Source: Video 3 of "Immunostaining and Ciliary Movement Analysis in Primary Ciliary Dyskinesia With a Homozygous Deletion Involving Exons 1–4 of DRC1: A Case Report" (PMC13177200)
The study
The authors examine a 29-year-old man with primary ciliary dyskinesia, an inherited disorder of cilia, who carries a homozygous deletion in DRC1, a gene for a subunit of the nexin-dynein regulatory complex of the ciliary axoneme. They use genetic testing, electron microscopy, immunofluorescence and high-speed video microscopy of cilia.

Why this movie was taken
It is the comparison recording, showing cultured ciliated cells from normal controls, not from the patient. The patient's airway cells were grown in air-liquid interface culture so that ciliary motion could be seen without secondary damage from inflammation or infection. This is a single-panel high-speed video seen from above; a separate video shows control cells from the side. No fluorescent marker is mentioned for it. The file has 480 frames, with no printed clock or scale bar; frame rate, playback speed and pixel size are not given.

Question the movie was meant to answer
How do the cilia of cultured control cells move when viewed from above, as a reference for the patient's cells?

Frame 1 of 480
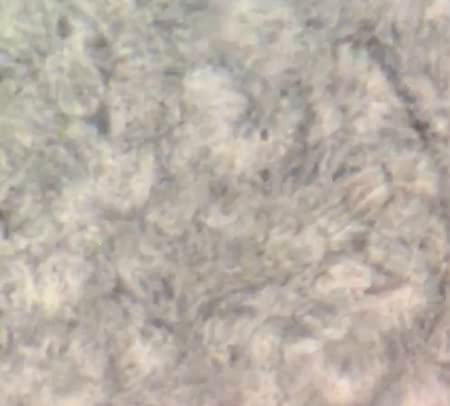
This is a cultured epithelium of control multiciliated cells, viewed down onto the apical surface. In human airway, each such cell carries roughly 200 motile cilia, anchored by basal bodies and built on a 9+2 axoneme. Outer and inner dynein arms use ATP to slide neighbouring doublets, and the nexin-dynein regulatory complex links those doublets, helping turn sliding into bending and coordinating which dyneins are active. DRC1 is part of that complex's scaffold, so its loss typically leaves cilia that still move but bend poorly. Control cilia should instead make a wide, planar stroke, with a fast effective sweep and a curled recovery, aligned within and between cells so that they push mucus one way. The movie asks what that motion looks like from above, as the reference for the patient's cells.

At this instant the surface appears densely ciliated: fine, curved strands, visible only by refraction, cover much of it, and in one patch right of centre they lie nearly parallel, probably neighbouring cilia leaning together at a similar phase. Elsewhere the texture is mottled, with strands pointing various ways, and individual cells are hard to outline. A single frame cannot show whether the cilia are beating, or their frequency, amplitude or coordination.

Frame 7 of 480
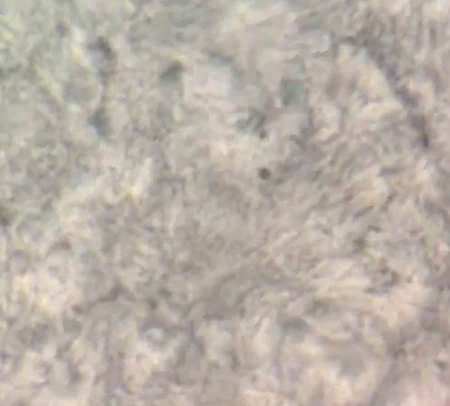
The control cilia are beating: within six frames the strands across the surface change their lean and curvature so much that almost nothing of the first pattern is left, while the dark groove between neighbouring ciliated areas stays in place. The cells are therefore not drifting; their ciliary layer is moving above them. A small round dark granule is also fixed, but a matching pair of spots appears in the patient's recording, so it is probably a speck in the light path and serves only as a landmark. In one area a row of nearly parallel strands persists for about three frames, then breaks up as the cilia take up new positions, and the shaded boundary beside it bows into an arch. Beside the granule, the aligned strands shift but stay roughly parallel, supporting the idea that neighbouring cilia there share a phase and beat axis.

Underneath, dynein activity is probably switching between sides of each axoneme, with intact nexin-dynein links helping convert sliding into large bends. The moving boundary could be a phase difference between adjacent groups, but it is too brief to establish a metachronal wave. No group can be followed through a complete cycle here, so effective and recovery strokes cannot yet be separated.

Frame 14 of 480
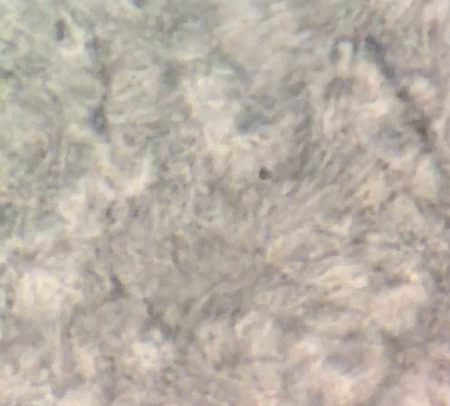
The control cilia keep beating, but neighbouring groups change posture at different moments, so the surface is not moving in unison. Beside the groove on the far side from the granule, the ciliary layer is mottled at first, then from about frame 11 resolves into fine, nearly parallel strands pointing away from the groove. Those cilia have probably swung into a shared lean that lays more of their length in the focal plane. In the area of the arched boundary, the arch straightens and fades into a smooth patch by about frames 11–12, and then fine curved strands reappear. This could be part of a repeating cycle, but one reappearance does not give a beat period.

The grooves stay fixed, so this remains local bending. Such staggered timing fits groups of cilia coupled through the surrounding fluid, as known in other ciliated epithelia, though no wave can be followed from cell to cell. The axes of the aligned patches differ, so a common stroke direction across the culture is not shown.

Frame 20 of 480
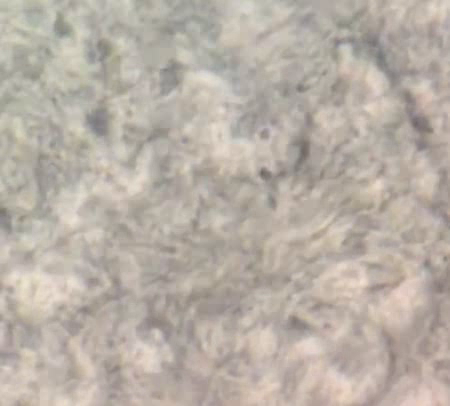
The cilia around the granule are changing posture and exposing what lies beneath them. The nearly parallel cilia beside it lose their shared lean over the first few frames, and by the last two frames a narrow dark gap has opened where those strands lay. Cilia bending out of the way probably uncover a shaded part of the surface between two groups. The ring-like spot near the granule is not newly uncovered: it was there from the first frame, merely faded around frames 11–15, and probably is, like the granule, a speck in the light path, so it says nothing about flow.

Neighbouring groups are again at other stages. Cilia across the groove stay lined up from about frame 14 to 18, then lose that order, while the groove breaks into separate dark spots; it is therefore probably partly a gap that cilia lean across, not simply a fixed cell border. In the area of the earlier arch, the smooth patch gives way to longer, sideways-lying strands, probably as cilia bend into the focal plane. Large bends like these would need dynein-driven sliding restrained by nexin links, but no complete stroke can yet be traced.

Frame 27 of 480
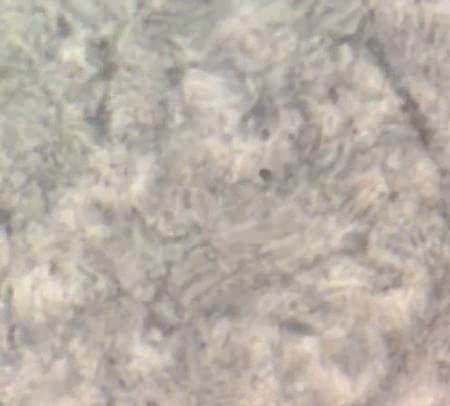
The cilia beside the granule close the gap they opened in the last interval, as expected if bending cilia repeatedly uncover and cover the same spot. The gap is still wide through frames 21–22 and fades by frames 23–24, and by frame 25 nearly parallel cilia lie beside and partly across it. They were similarly aligned before it opened, so this may be part of a beat cycle, but one return cannot give its period or separate the strokes.

In the area of the earlier arch, the sideways-lying cilia lose their order by about frame 22. A curved parallel set then appears just beside them by frames 24–25 and lies flatter by frame 27. Meanwhile the cilia next to the groove, parallel and nearly flat a few frames ago, turn to a steeper axis by about frames 23–25 and then look mottled again, so they leave their shared lean as the gap by the granule closes. Neighbours probably keep a shared phase locally, but no wavefront can be followed between the patches.

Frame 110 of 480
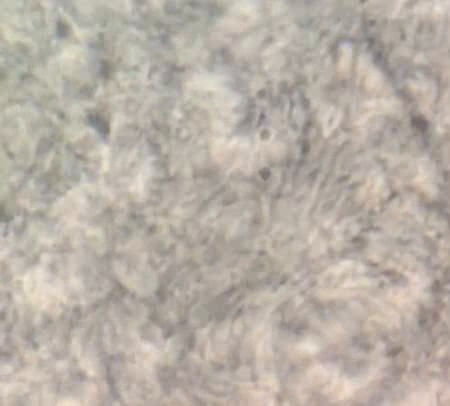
The control cilia are still beating, and a repeating cycle is now clear. Across the epithelium the ciliary pattern comes back to its best match after about 26 frames. The group next to the groove shows it most plainly: its cilia lie parallel and nearly flat at about frames 45, 69 and 98 and look steeper or mottled in between. Activity does not decline, and the main grooves keep their places, so the epithelium stays put while its ciliary layer moves.

Next to the granule, a dark gap is open at frame 84, covered by about frames 89–91 and open again by frames 103–107, with partial darkening in between. Cilia below the granule slant at first, lie nearly sideways around frames 97–103, then slant again by frame 110. These local returns of roughly 20–26 frames are probably single beats, but without the frame rate they give no beat frequency. The parallel cilia beside the granule return to a similar slant, suggesting a stable local beat axis, probably set by basal-body orientation. The sideways phase could be cilia bending low during recovery, or other cilia entering focus. Intact nexin links probably help keep these bends repeatable.

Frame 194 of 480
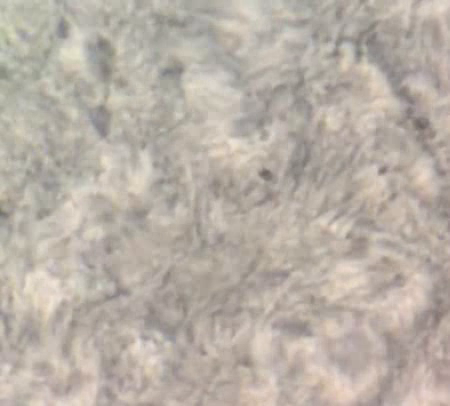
The control epithelium is in the same working state as before: its cilia beat with undiminished activity, its grooves have not moved, and the ciliary pattern still returns after about 25 frames. This steadiness is what is expected when ATP supply and axonemal regulation are intact, though it does not test the nexin links directly. Beside the granule, cilia cover the gap at about frame 171, expose it through frames 174–178, partly cover it through the next frames and cover it most fully at about frame 190. By frame 194 the gap is only beginning to reopen. Covering to covering takes about 19–20 frames, so this patch may run slightly faster than its neighbours; the group next to the groove takes about 27.

As the gap opens, the cilia bordering it stand in a steep parallel slant, whereas at frames 168–171 the clearest parallel cilia lie farther from the granule and at a flatter angle. Neighbours there probably share a beat axis but differ in phase. The groove also alternates between continuous and separate dark spots, supporting intermittent covering by cilia. Effective and recovery strokes remain unresolved.

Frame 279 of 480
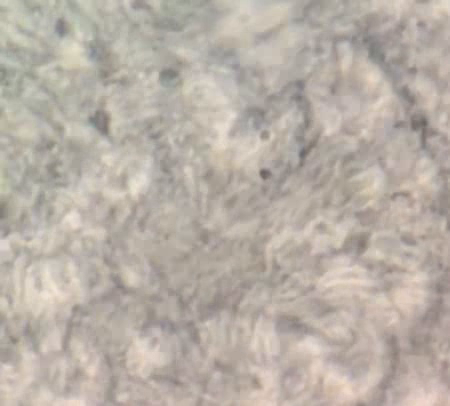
The control cilia keep beating in the same pattern, and the surface beside the granule now shows two neighbouring groups taking turns. Two gaps lie there, the dark one beside the granule and a rounder one above the ring-like spot. Both are exposed around frames 253–256, but their closures are staggered. Cilia cover the upper gap most fully at frames 260–262 and expose it again by about frame 265; the granule gap is palest only at about frames 272–273, then reopens by frames 275–279. The groups bordering the two gaps are therefore offset by about half a cycle at closing, rather than beating in phase. Fluid coupling between near neighbours could hold such an offset, or the groups may simply run independently.

Each gap returns after about 23–26 frames, in line with the return of the ciliary pattern as a whole, about 26 frames, so this is probably the beat cycle. The grooves stay in place, showing no drift of the tissue. Repeated bending fits an axoneme whose nexin links are intact, but no consistent difference between a fast and a slow half of the cycle can be made out, so effective and recovery strokes still cannot be assigned.

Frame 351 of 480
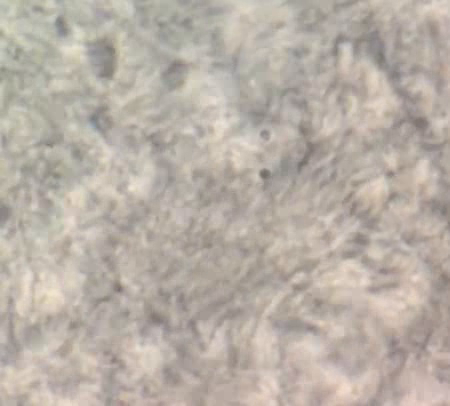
The control cilia are still beating on the same stationary epithelium, with no loss of activity and a pattern that still returns after about 25 frames. Cilia below and beside the granule return to the slant seen at frame 279, so their local beat axis has probably stayed stable, as expected if basal-body orientation sets it.

Neighbouring groups again stay out of step. Cilia begin to cover the gap beside the granule at frame 325 and cover it most fully at about frame 331, while the area above the ring-like spot is broadly exposed at the start. The granule gap is widest around frames 335–341, then narrows by frames 342–343 as the upper area broadens by frames 343–348. The bordering cilia therefore probably keep an offset that varies between beats. The granule gap darkens again by about frame 348, sooner than a full cycle, so more than one group probably sweeps across it. Fluid coupling could produce such a lag, but no travelling wave can be traced. In the groove, one dark spot is covered around frames 335–338 and partly exposed again by frame 341, consistent with cilia sweeping across fixed gaps.

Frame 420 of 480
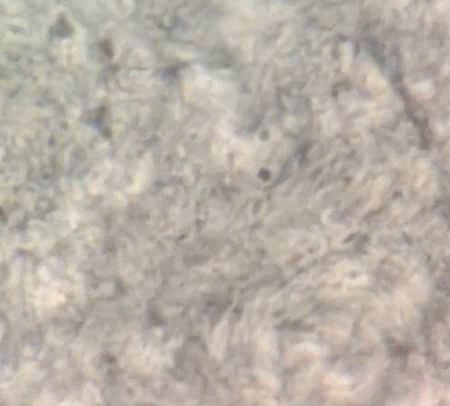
The control epithelium remains in the same state: its cilia keep beating with a return of about 26 frames while the main grooves hold position, giving no sign of fatigue.

Beside the granule, the cilia seem to reorient as well as cover and uncover a gap. Slanted parallel strands border the granule around frames 392–401, with the narrow gap between them most covered at about frame 404; a steeper dark band lies farther from it around frames 407–413, fades by about frames 415–417, and the slant and adjacent narrow gap return by frames 419–420. The gap is thus probably a shifting space between ciliary groups, not just a fixed opening. The slanted posture itself returns after roughly 20–26 frames, in line with the beat cycle.

The dark area above the ring-like spot is broad around frames 403–407, when the granule gap is most covered, and shrinks around frames 411–417 without ever closing fully. The two gaps again do not open together. Repeated return to a similar posture fits dynein-driven bending regulated by intact nexin links, though stroke direction remains unresolved.

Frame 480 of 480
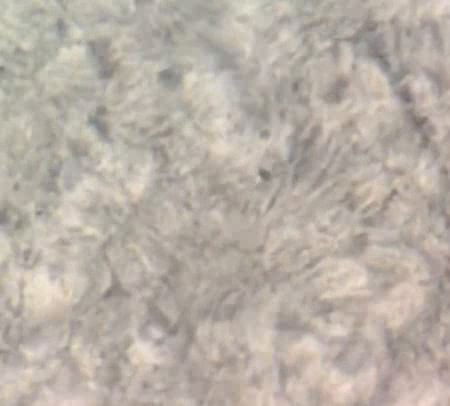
The control cilia finish the recording still beating over an anchored epithelium, and the area around the granule returns to a similar posture once more. A slender slanted bundle just below the granule at frame 454 is gone by 457, as a steep dark band stands beside it through about 461. Cilia farther below lie sideways around 464-467, the strands lose order by 470-473, and the slanted bundle is back by 477-480. This return of about 23-26 frames agrees with most earlier ones, and the sideways phase again falls between two slanted phases, as at frames 97-103. That fits cilia bending low in recovery, though different cilia may be entering focus.

Farther from the granule, a small three-pointed gap is uncovered by frame 480 while the uppermost dark spot in the upper-left groove shrinks, so groups remain out of step. The control reference is therefore sustained, repeating, locally aligned bending, consistent with working dyneins and nexin links; beat frequency, stroke direction and transport are not shown.

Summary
Multiciliated control cells hold their apical surfaces in place while the cilia above them bend rhythmically. In motile cilia generally, ATP-driven dyneins slide microtubule doublets, and nexin-dynein links help turn that sliding into coordinated bends. Here, cilia changed lean and curvature so far by frame 7 that the starting pattern was lost, and across the field it partly returned after about 26 frames, in every stretch to frame 480. The cells next to the groove show this best: their cilia lie parallel and nearly flat, look steeper or mottled, then lie flat again (about frames 15, 45, 69 and 98). Local groups run at about 23–27 frames; apparent returns of 16–19 frames near frame 194 were an unfinished cycle. Activity stayed level and the grooves moved by less than one pixel; the kymograph likewise shows a persistent dark band crossed by brief fluctuations, with no arrest. The granule and ring-like spot are probably specks in the light path, because a matching mirrored pair appears in the patient's recording; they are landmarks, not cell structures.

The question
The movie answers the question partly. From above, control cilia beat continuously and periodically, with clear changes of posture and local alignment, but neighbouring groups are not in unison: beat timing is shared only over roughly one cell width. Frames 1–27 show the bending most directly; 28–110, 253–279, 394–420 and 454–480 show returns to similar postures. As a reference, the contrast with the patient's top view is large: fluctuation over time is about a third of the fine-scale contrast in control but about one twentieth in the patient, consistent with smaller excursions, though focus and ciliary density may differ. In another DRC1 deletion, beat frequency was normal but amplitude reduced (PMC9298917), so posture change may be the more useful comparison. One ciliary shaft could not be followed through a full stroke, so amplitude, effective and recovery directions, and a travelling wave remain unresolved. Frequency cannot be calculated without the capture rate and playback speed, and transport is not shown. The control alone cannot prove that the nexin links are intact.

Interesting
First, neighbouring groups take turns: the two gaps near the granule close about half a cycle apart at 253–279, and over the whole movie their fluctuations match best at a lag of 10–12 frames, though weakly. Fluid coupling may hold an offset, or the groups may run at slightly different rates. I am fairly sure of the asynchrony, less of the cause. Phase maps at different medium viscosities would test this.

Second, aligned patches have different axes, while strands in the patch by the granule keep nearly the same axis throughout. Basal-body polarity may be consistent locally but incomplete across the culture; in reconstituted human bronchial epithelium, beat orientation is tied to local flow (PMC7242329). I am fairly sure of the local axis, unsure about polarity, since lean is not stroke direction. Stroke tracking followed by basal-foot staining would help.

Third, dark spots along the groove reappear in fixed places (20, 351, 480) but vary in size, one of them at about the beat period (27 frames). They could be sparsely ciliated or non-ciliated apices, or recesses, intermittently covered by neighbouring cilia. I am fairly sure of the covering, unsure of identity. Focus stacks, then staining for junctions, acetylated tubulin and secretory-cell markers in the same field, could distinguish these.

